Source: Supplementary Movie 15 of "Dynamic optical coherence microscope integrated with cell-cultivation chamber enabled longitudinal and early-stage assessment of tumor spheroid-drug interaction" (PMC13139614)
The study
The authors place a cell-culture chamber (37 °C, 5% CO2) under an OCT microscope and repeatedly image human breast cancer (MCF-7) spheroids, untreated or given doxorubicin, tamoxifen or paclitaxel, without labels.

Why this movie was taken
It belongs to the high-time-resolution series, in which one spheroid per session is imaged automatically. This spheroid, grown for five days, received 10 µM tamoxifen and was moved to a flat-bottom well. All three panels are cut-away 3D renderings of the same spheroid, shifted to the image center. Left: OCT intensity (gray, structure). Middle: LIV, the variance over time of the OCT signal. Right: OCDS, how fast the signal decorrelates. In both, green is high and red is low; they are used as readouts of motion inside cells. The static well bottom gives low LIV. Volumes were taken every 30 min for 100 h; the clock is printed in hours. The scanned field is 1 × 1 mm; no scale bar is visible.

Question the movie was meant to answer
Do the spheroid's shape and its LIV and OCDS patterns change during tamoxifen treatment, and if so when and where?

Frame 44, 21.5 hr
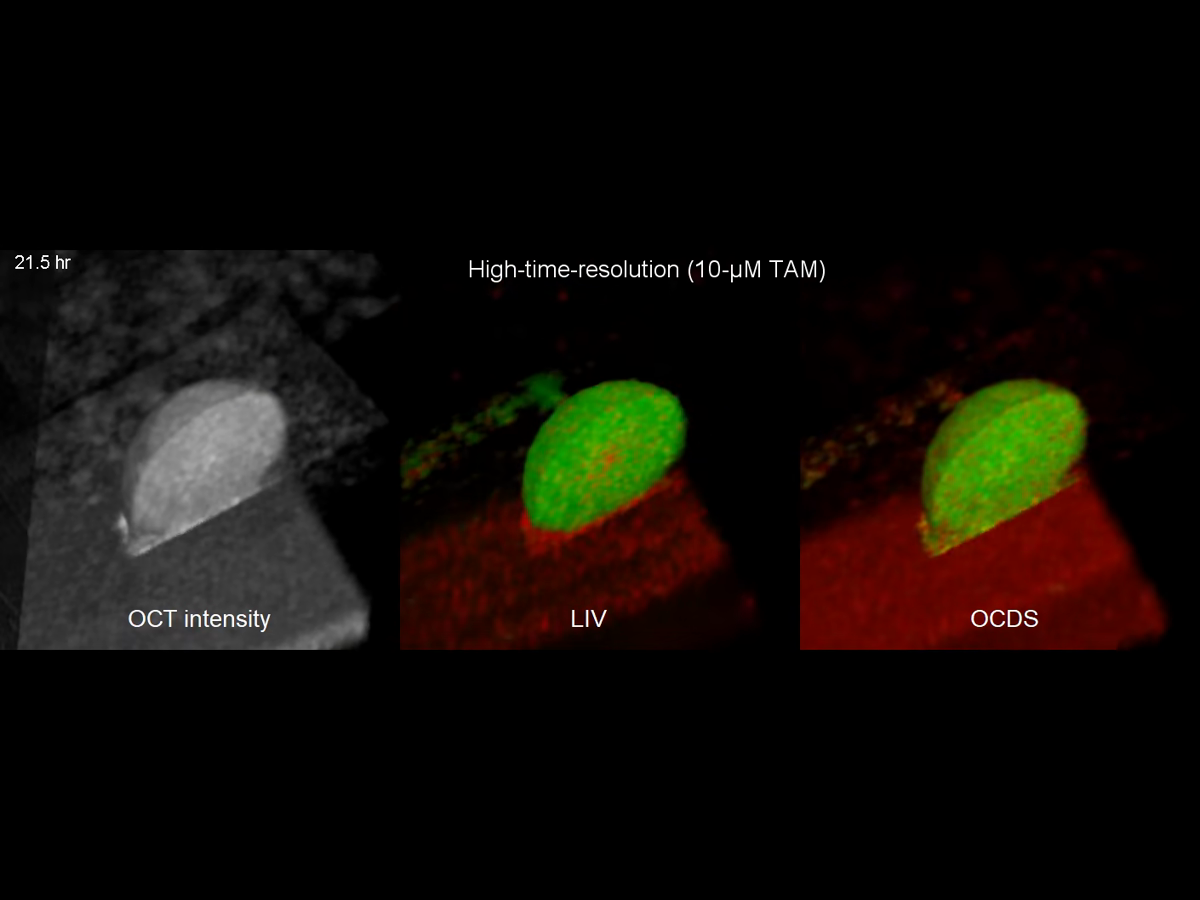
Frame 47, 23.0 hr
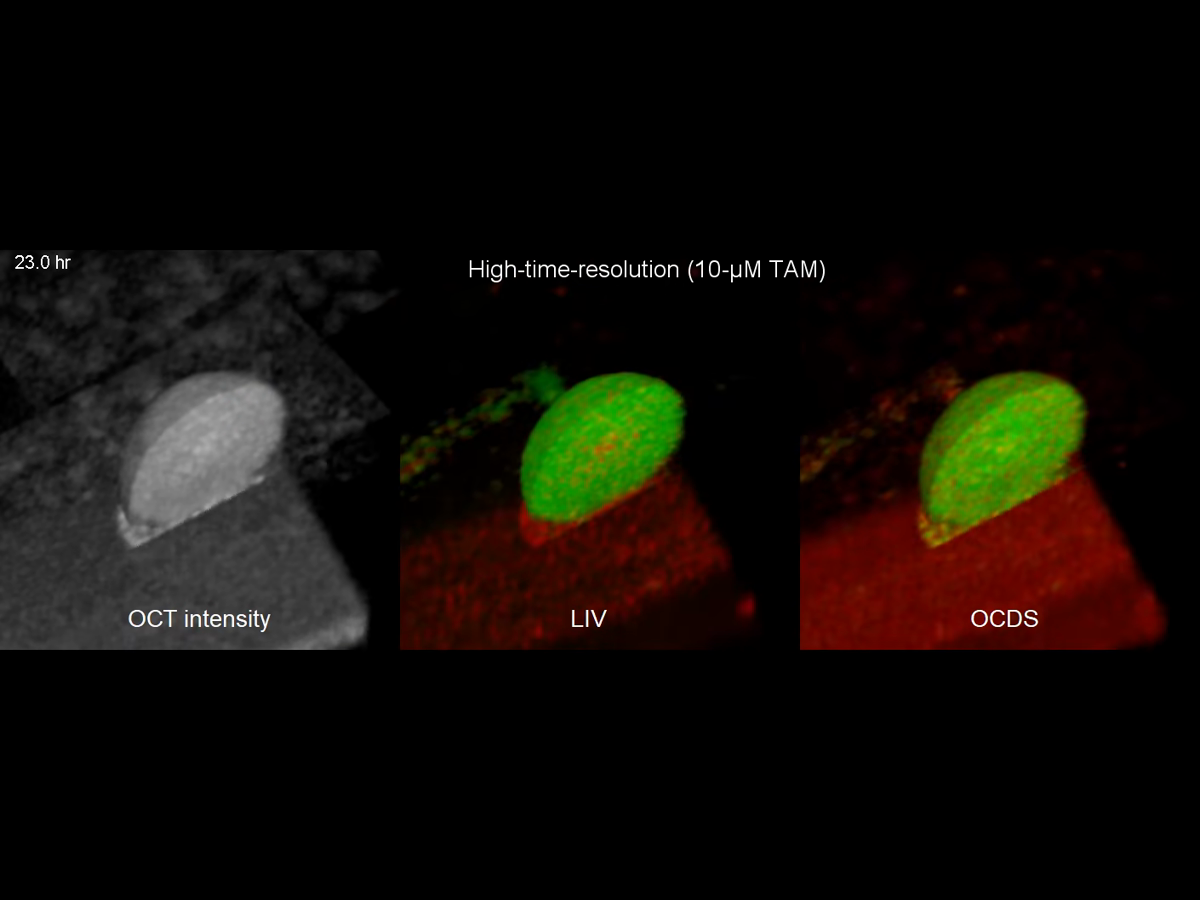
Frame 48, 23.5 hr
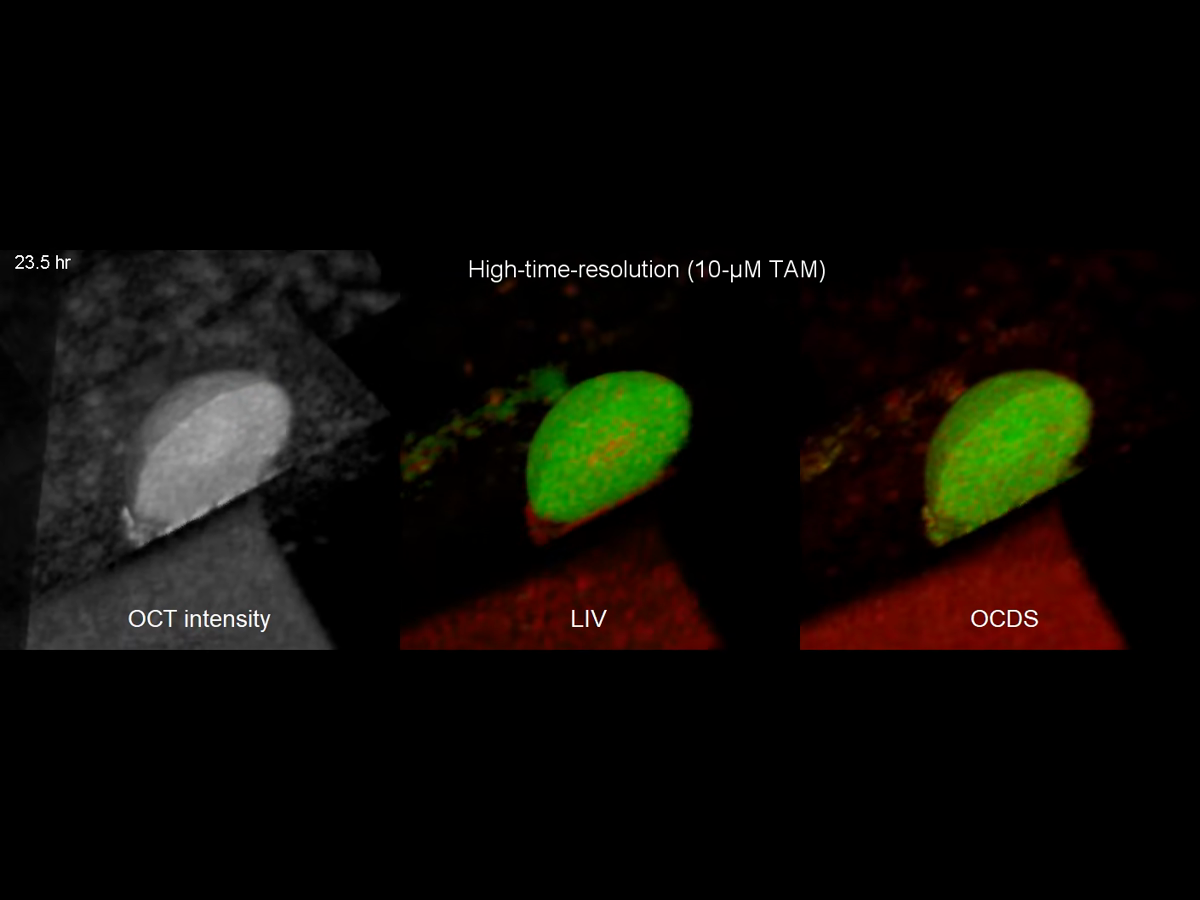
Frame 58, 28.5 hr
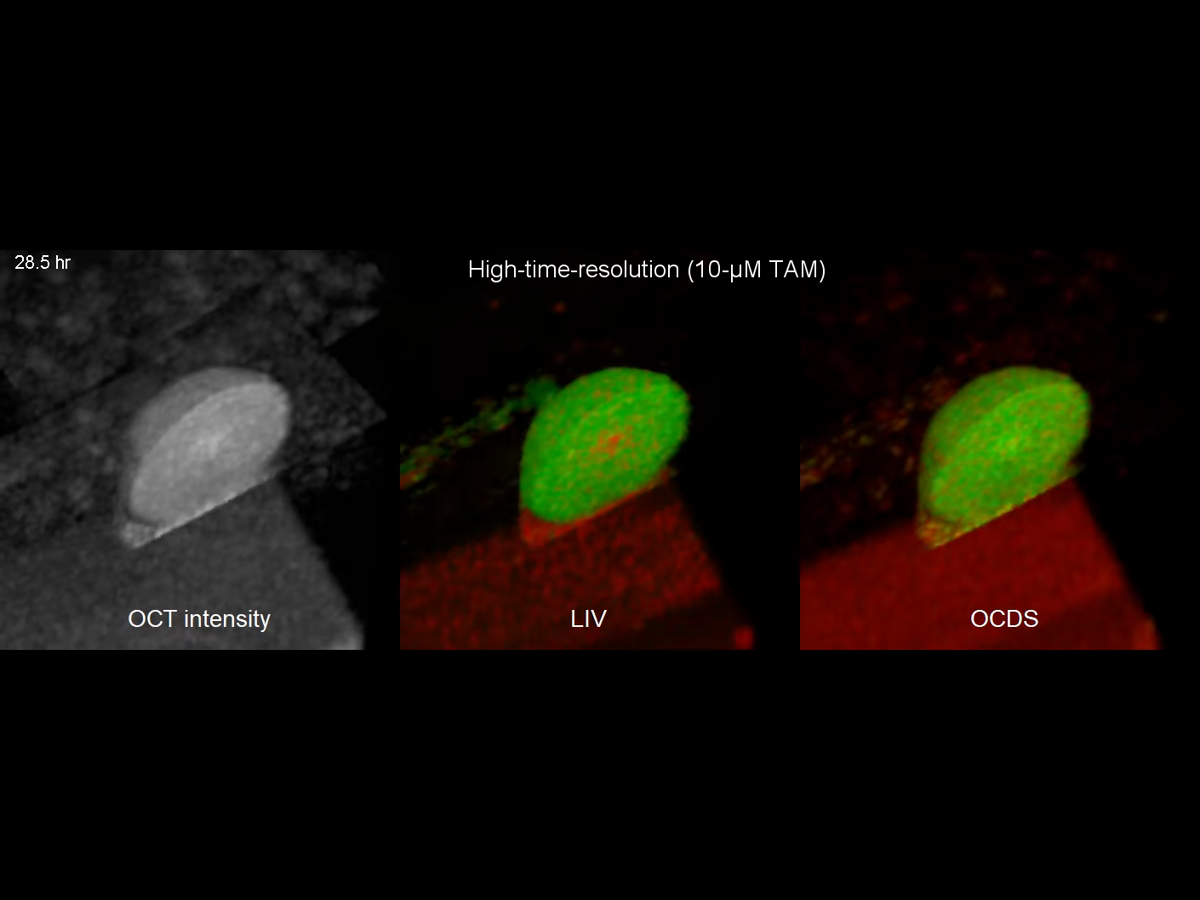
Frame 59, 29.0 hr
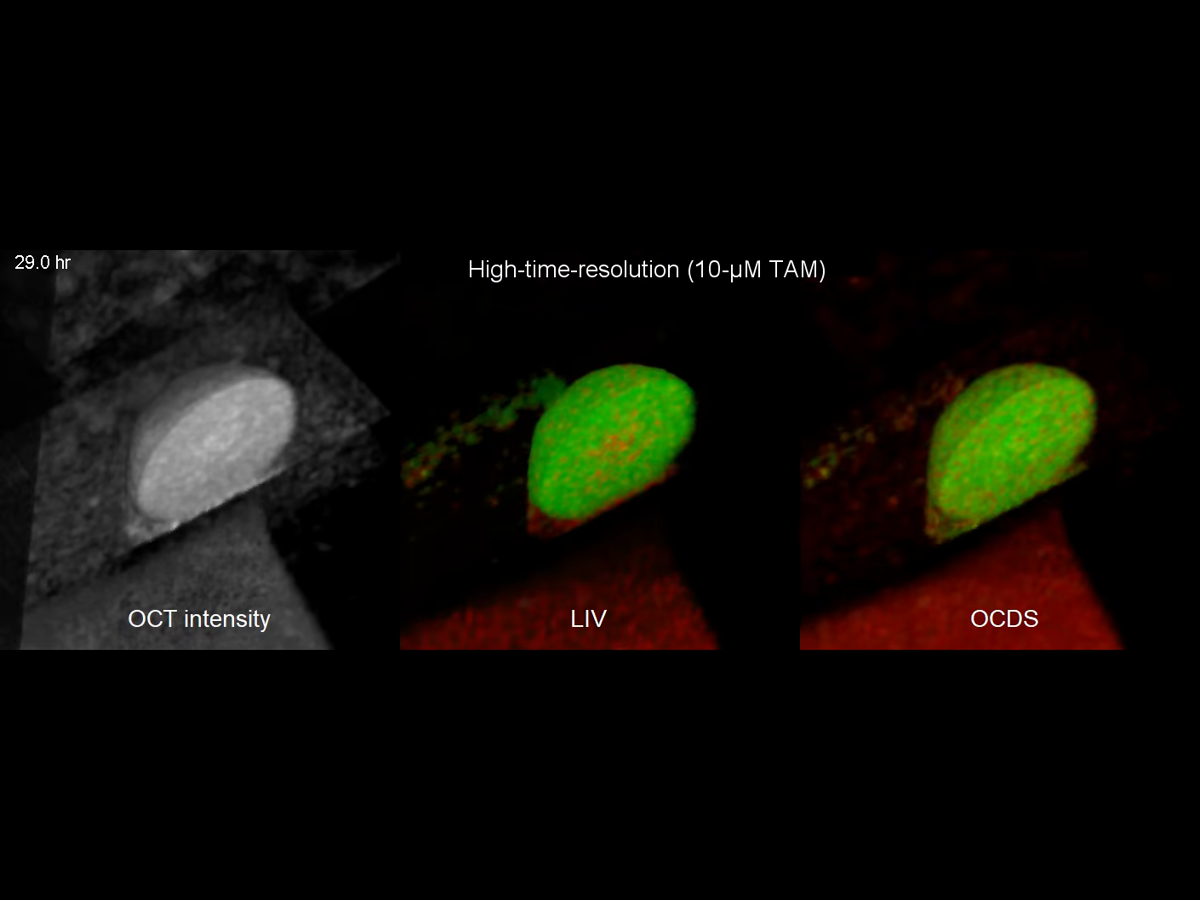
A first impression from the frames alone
The future slow core is among the fastest-decorrelating tissue just before it slows. Seen: from about 16.5 to 30.5 hr the central tissue is among the highest-OCDS parts of the section (clearest at 16.5, 23.5 and 28.5 hr), although its LIV is speckled and lower than in the outer tissue. A low-OCDS spot then appears at this site, faint at 33 hr and distinct by 36 hr. The notes describe the fading of the first OCDS core and the start of the second, but not this local high between them. Inference: central cells may pass through a phase of small-amplitude, fast motion before they slow, for example stress-driven organelle activity or mitochondrial fragmentation under hypoxia. Caveat: where real fluctuation is weak, noise can raise OCDS. However, the switch to low OCDS comes without a matching obvious rise in LIV or drop in OCT intensity, so noise alone does not easily explain it.

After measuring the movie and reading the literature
Spheroid center peaks in OCDS before turning red
In one tamoxifen-treated tumor spheroid the central tissue gave a raised OCDS motion readout for about 20 hours before it turned red, but this readout responds only to a middle band of speeds, so the change does not show that cells sped up and then slowed down.

The test that would decide what this means, raw correlation curves with faster sampling and a marker of death or oxygen, cannot be run on color movies. What can be checked is the pattern.

In this one spheroid the center does pass through a high in OCDS before it turns red. I followed hue by radius on the cut face in all 196 frames. The first red center fades; from 10 to 30.5 h the center is greener than the ring in 41 of 42 frames, most at 16-20.5 h (+7.5±2.2). It falls clearly below at 35-39.5 h (-15.7, 0 of 10 frames above). LIV is lower there throughout, and the center is the brightest part in OCT. It is not the hottest place: the core site ranks at the 81st percentile.

Outer tissue follows later, in two groups rather than a smooth wave: inner shells peak near 26 h, outer ones near 46-48.5 h. Once radius is removed, local OCDS does not predict when a place falls (-0.05).

The first reader's meaning, fast motion and then slowing, does not follow. OCDS is the slope of correlation loss between about 0.2 and 1.2 s. A simulation of the protocol shows it vanishing for motion that is too fast, and also for weak or slow motion in noise. The same laboratory found the red core of an untreated MCF-7 spheroid to be fast at finer sampling (PMC10505213), and the present supplement says so for two late cores. Here core LIV rises (52 to 80) at 48-66 h while OCDS sinks, which fits motion becoming too fast to register. Against that, LIV falls during the onset of the red core, which looks more like fewer moving scatterers or slowing, and noise could also give high LIV with low OCDS. So the tissue probably crosses the band that OCDS can see, but the direction is unresolved.

Repeats are weak. Two of five other movies show a small high before a red core (untreated Movie 13, paclitaxel Movie 16, the latter with a late reversal). Tamoxifen Movie 8 has the high without a red core by 100 h; doxorubicin Movie 14 and untreated Movie 5 have no such high. The high is therefore neither necessary nor sufficient for a low core, and a drug effect is untested.

The paper reports the core vanishing at 12 h and recurring by 35 h and plots the spheroid mean rising, then falling (Fig. 8); Fig. 7 and S4 show the green phase without comment. What remains new is a time order in one spheroid.

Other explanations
1. First reader: small, fast motion (organelle stress, mitochondrial fragmentation under hypoxia), then slowing. For: low LIV with high OCDSl. Against: high OCDSl means about second-scale fluctuation, not the fastest, and low OCDSl is not proof of slowness. No marker. 10%.
2. Loss of moving scatterers, with remaining noise driving OCDSl down. For: LIV falls at 20-48 h; noise lowers OCDSl in simulation. Against: the center is the brightest OCT region; LIV rises later. 15%.
3. Noise creating the high. Against: wrong sign in simulation and bright center. Under 5%.
4. Moving cut plane or segmentation. For: volumes are recentered; the best disc is off-center. Against: 41 of 42 frames over 20 h. 5%.
5. Contributor, not exclusive: recovery of the initial red core after transfer, then relapse. For: the initial red center fades here by about 12 h, and the paper says the same for doxorubicin and paclitaxel. About 30%.
6. Contributor: tamoxifen enhances or prolongs the high. For: the two tamoxifen spheroids have the longest highs. Against: n=2, different studies; weak forms in untreated (Movie 13) and paclitaxel. About 20%.

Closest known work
Nearest: PMC10505213 (opened): untreated MCF-7 and HT-29 spheroids; the red OCDSl core was shown to be fast by finer sampling. Same metric and core; no time course of a preceding central peak.
PMC10858208 (opened): same cells and drugs at 1, 3, 6 days; low-OCDSl center surrounded by high OCDSl with doxorubicin, growing low regions with 10 µM tamoxifen. Same layered pattern, too few times for a sequence.
PMC8606131 (opened): OCDSl selective for slow motion; LIV time course over 20 h; no OCDSl peak in the passages read.
PMC11934154 (abstract opening only): hepatocyte spheroid layers.
Searches 24-26, 36, 37 gave no report of the central peak. Left as new: only the time order in one spheroid (central OCDS high at 10-30 h, then red core), with two weak partial repeats.

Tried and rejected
Noise bias as cause of the high: wrong sign in simulation, center brightest. Local prediction of the core: gone after radius correction (-0.05). Core site as hottest spot: no, 81st percentile. Even outward wave: no, peak times form two groups.
All other-movie results. Every 3rd frame, about 3 frames per window, core minus ring. Movie 13: -2.1±10.7, +4.8, +4.7, +2.7, -0.5, then -32.9 by about 27 h. Movie 16: -2.8±8.1, +5.2, +10.6, +6.3, -4.9, +15.1±8.8 (a late reversal against a clean sequence), -1.4, -6.4, -10.9, -22.6. Movie 14: -4.5, +1.9, then -1.0 to -14.1. Study-1, one frame per 4 h, inner minus outer by depth from the edge: Movie 8 from -2.2 to a maximum of +10.6, +2.1 at 100 h; Movie 5 mostly -2.5 to +1.3, one frame at +4.8 (56 h), -10.7 at 4 h, -21.0 at 100 h.
Face outlines in late Movies 14 and 16 are poor. The core site in each movie was chosen from its later low, so the comparison is not blind. The LIV scale ends at 10 dB² while mean LIV is about 12-14, so LIV hue may saturate. A check gave no output and was repeated as a check.

